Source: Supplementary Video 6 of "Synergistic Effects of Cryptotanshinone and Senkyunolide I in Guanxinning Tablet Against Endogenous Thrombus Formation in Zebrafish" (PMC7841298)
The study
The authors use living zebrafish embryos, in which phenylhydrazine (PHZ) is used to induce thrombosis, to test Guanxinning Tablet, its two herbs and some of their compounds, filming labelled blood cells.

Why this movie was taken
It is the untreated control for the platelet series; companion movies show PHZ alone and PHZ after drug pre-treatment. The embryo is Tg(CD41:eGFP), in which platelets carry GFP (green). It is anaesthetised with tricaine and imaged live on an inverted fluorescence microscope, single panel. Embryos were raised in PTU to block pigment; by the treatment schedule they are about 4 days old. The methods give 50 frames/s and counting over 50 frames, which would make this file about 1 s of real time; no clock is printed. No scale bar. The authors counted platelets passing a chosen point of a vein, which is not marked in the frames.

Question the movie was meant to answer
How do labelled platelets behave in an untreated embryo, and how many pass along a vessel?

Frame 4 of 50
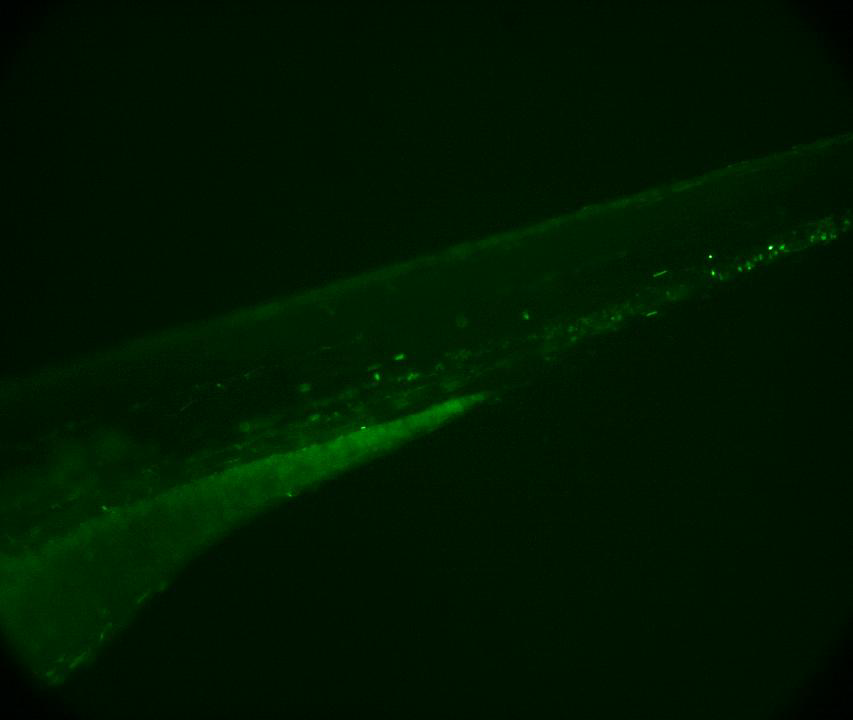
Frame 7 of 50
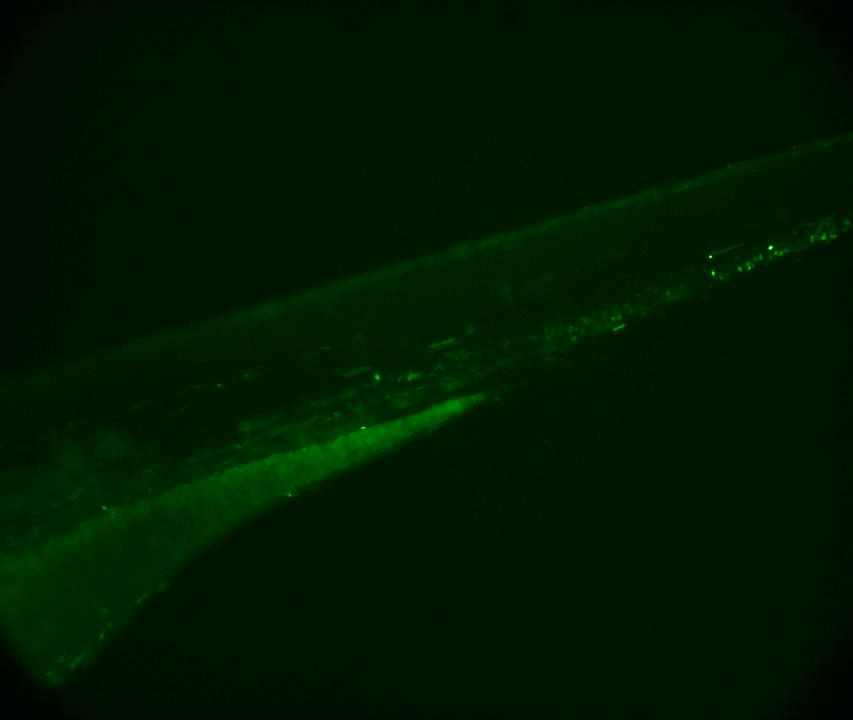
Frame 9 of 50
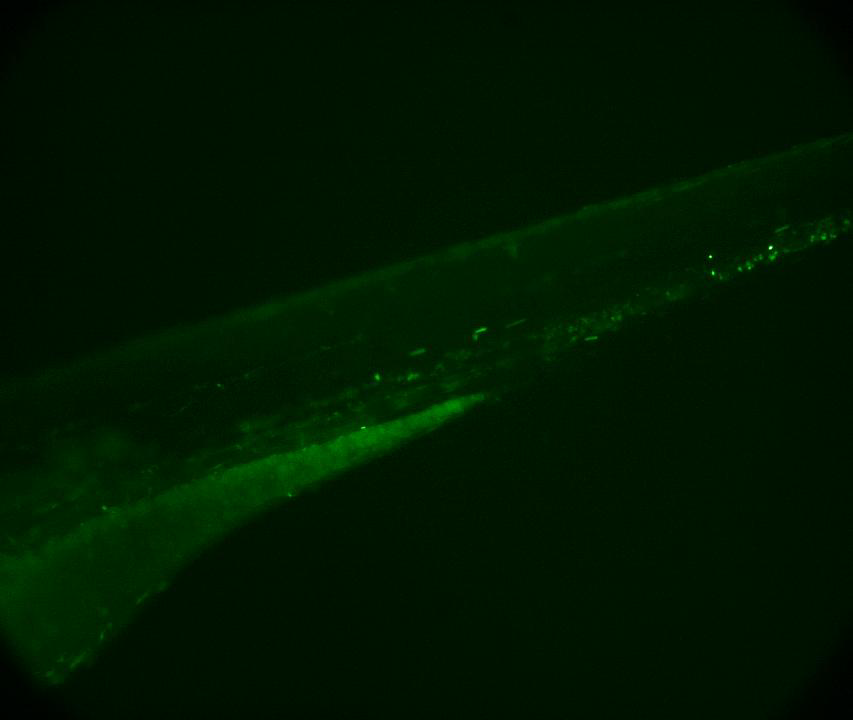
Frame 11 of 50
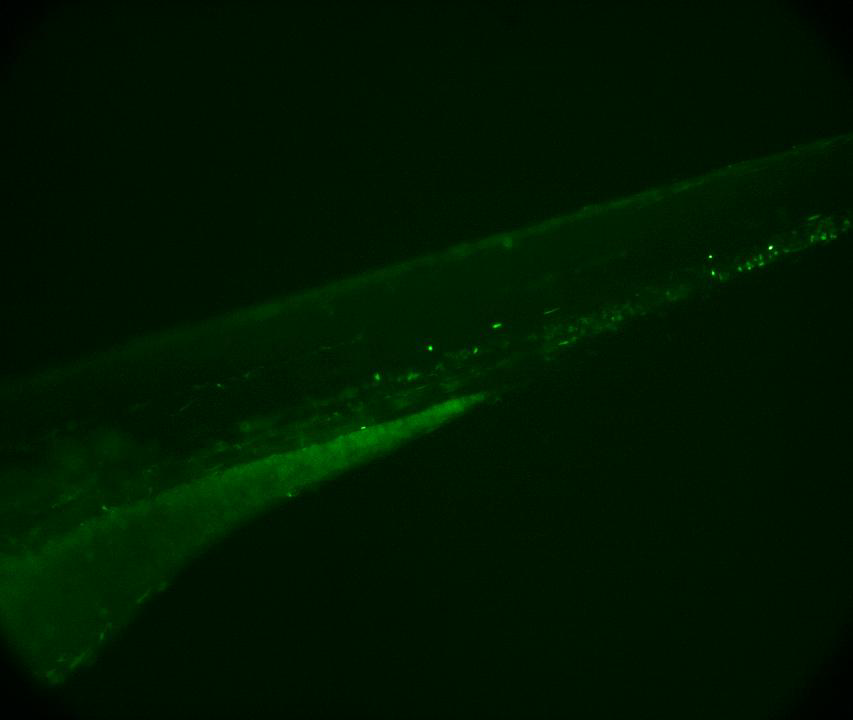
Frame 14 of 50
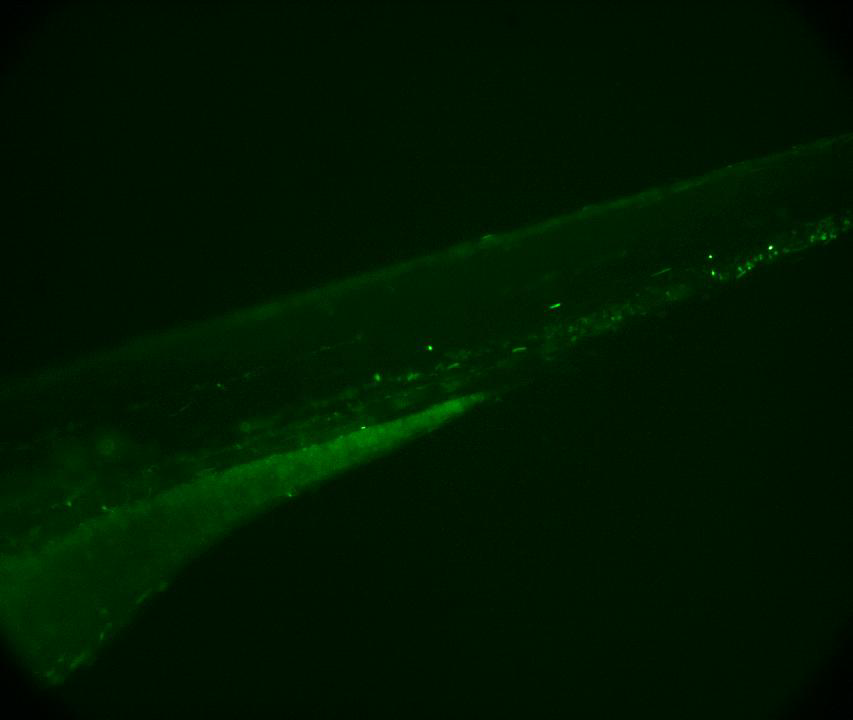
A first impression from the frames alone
Normal thrombocytes stop dead at branch mouths, one through a full heartbeat, then climb on. Seen: one aortic thrombocyte becomes a sharp spot at frames 3-5. A second sits in exactly the same place from 10 to 17, while other cells pass it and a full upstroke goes by. A third becomes a compact spot near 31. A hazy fourth is reported parked from about 14 to 30. Each then moves dorsally. Inference: low aortic pressure alone cannot hold the second cell, so still flow at the branch apex, a tight ostium or brief weak adhesion must contribute. This happens without PHZ, so a halted cell is not by itself a sign of thrombosis.

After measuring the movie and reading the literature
Some platelets pause at artery branch mouths
In one untreated zebrafish larva, two of the four fluorescent platelets seen entering side branches of the main trunk artery waited almost motionless at the mouth for one and a half to three heartbeats before moving on, probably the ordinary 'lingering' of blood cells at vessel forks, though the cause was not tested.

The cause of these pauses is untested here: the vessels are unlabelled and red cells invisible. What is seen is that in one untreated larva two of four platelets entering side branches of the aorta wait at the mouth.

Cell B comes down the aorta, brakes, sits within one pixel for frames 10-17, then stretches and climbs. A frozen compression block cannot explain it, since its pixels change like those of a static bright spot and the same object moves off. Hazier cell D stays for frames 14-29 and then rises. The aorta pulses every 5.45 frames, so B sits through one upstroke and D through two. A and C merely creep for two or three frames, which slow-phase flow can explain. The claim that others pass B fails beside B itself: those cells are downstream or in the vein.

As a control, I listed every near-aorta step under 4 pixels: ten of eleven belong to A, B and C, the other to a venous cell crossing the aorta. No cell continuing down the aorta paused.

A published heart rate of 212 per minute implies about 19 frames per second, not 50, so the waits are about 0.45 and 0.85 s.

In video 8 (PHZ and aspirin) one of three entries is held, fixed for 13 frames and nearly so for four more. Video 7's one entry is not held and video 9 has none. Overall three of eight are held and five are not.

Mechanical lingering at the fork is my best reading. Pauses belong to cells that turn into branches, held cells leave with a pulse, and platelets also pause at the dorsal junctions. But five upstrokes failed to release a held cell, so wall contact seems likely and specific adhesion stays open. Two tests did not settle it. A red-cell spot at a branch mouth in video 1 is bright on average but not in every frame, and a crossing vessel scores as high. Flicker that might reveal red cells moving in B's branch equals that of empty tissue.

Red cells are known to linger at forks, in vivo and in chips. The source paper counts passing platelets; its text passages, Figures 1 and 2 and supplement mention no pauses. What remains new is the cell type, the site and the length of the wait. The practical caution is narrow: in this one larva, a platelet halted for under a second was not, by itself, thrombosis.

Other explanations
1. Branch temporarily full of, or blocked by, unlabelled red cells (17%). For: red cells are invisible and no labelled cell moves in B's branch during its wait. Against: B then climbs about 8-16 px/frame in both flow phases. Test run: temporal flicker along B's branch during the wait (SD 0.50) and after (0.45) is no different from empty tissue (0.40-0.57), so the test is blind and decides nothing.
2. Brief specific platelet adhesion at the mouth (18%). For: fixed to about 1 px through five failed upstrokes. Against: pauses at other junctions; nothing molecular. The red-cell comparison that could have excluded it is inconclusive.
3. Slow-phase stop only (under 3% for B and D; about 90% for A and C): B and D span upstrokes.
4. Codec ghost, repeated frames or projection (about 2%): pixels vary and the same object climbs away.

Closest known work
Nearest, PMC13351919 (opened): in vivo lingering of red cells at bifurcations; longer residence near the apex with more wall contact. Same: cells reside at a fork, then enter one branch. Differs: mammalian red cells.
PMC11480766 (opened): red cells linger in a microfluidic fork, folding round the apex; frequency about 0.11, in vivo 0.1-0.2. Differs: red cells, in vitro, far shorter waits (five times an 18 ms passage).
PMC9251365 (opened): flow in zebrafish dorsal aorta and intersegmental arteries, 212 bpm at 4 dpf; it excludes branch junctions from vessel diameter measurement; no pause in the passages read.
PMC10721208 (opened): zebrafish microvessel flow model; no thrombocyte dwell in the passages read.
PMC8463691 (opened): thrombocyte build-up after tail transection, a wound.
Left as new: the cell type, the aorta-to-intersegmental mouth, and waits of 1.5-3 beats. Searches 20, 27 and 29 found no thrombocyte report, in open papers only.

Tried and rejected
Codec freeze, duplicates, drift: rejected. 'Each stops dead': rejected for A and C. 'Other cells pass it': not seen in the aorta beside B. Spot at (200,475), frames 14-35: not the hazy fourth cell; it later moves ventrally over the yolk extension. Video 1 spot as proof that red cells park at mouths: withdrawn after comparison with 162 aortic sites; most kymographs there were too crowded. Branch flow from red-cell flicker: blind. Videos 2-5 not opened. The first script failed on an import.

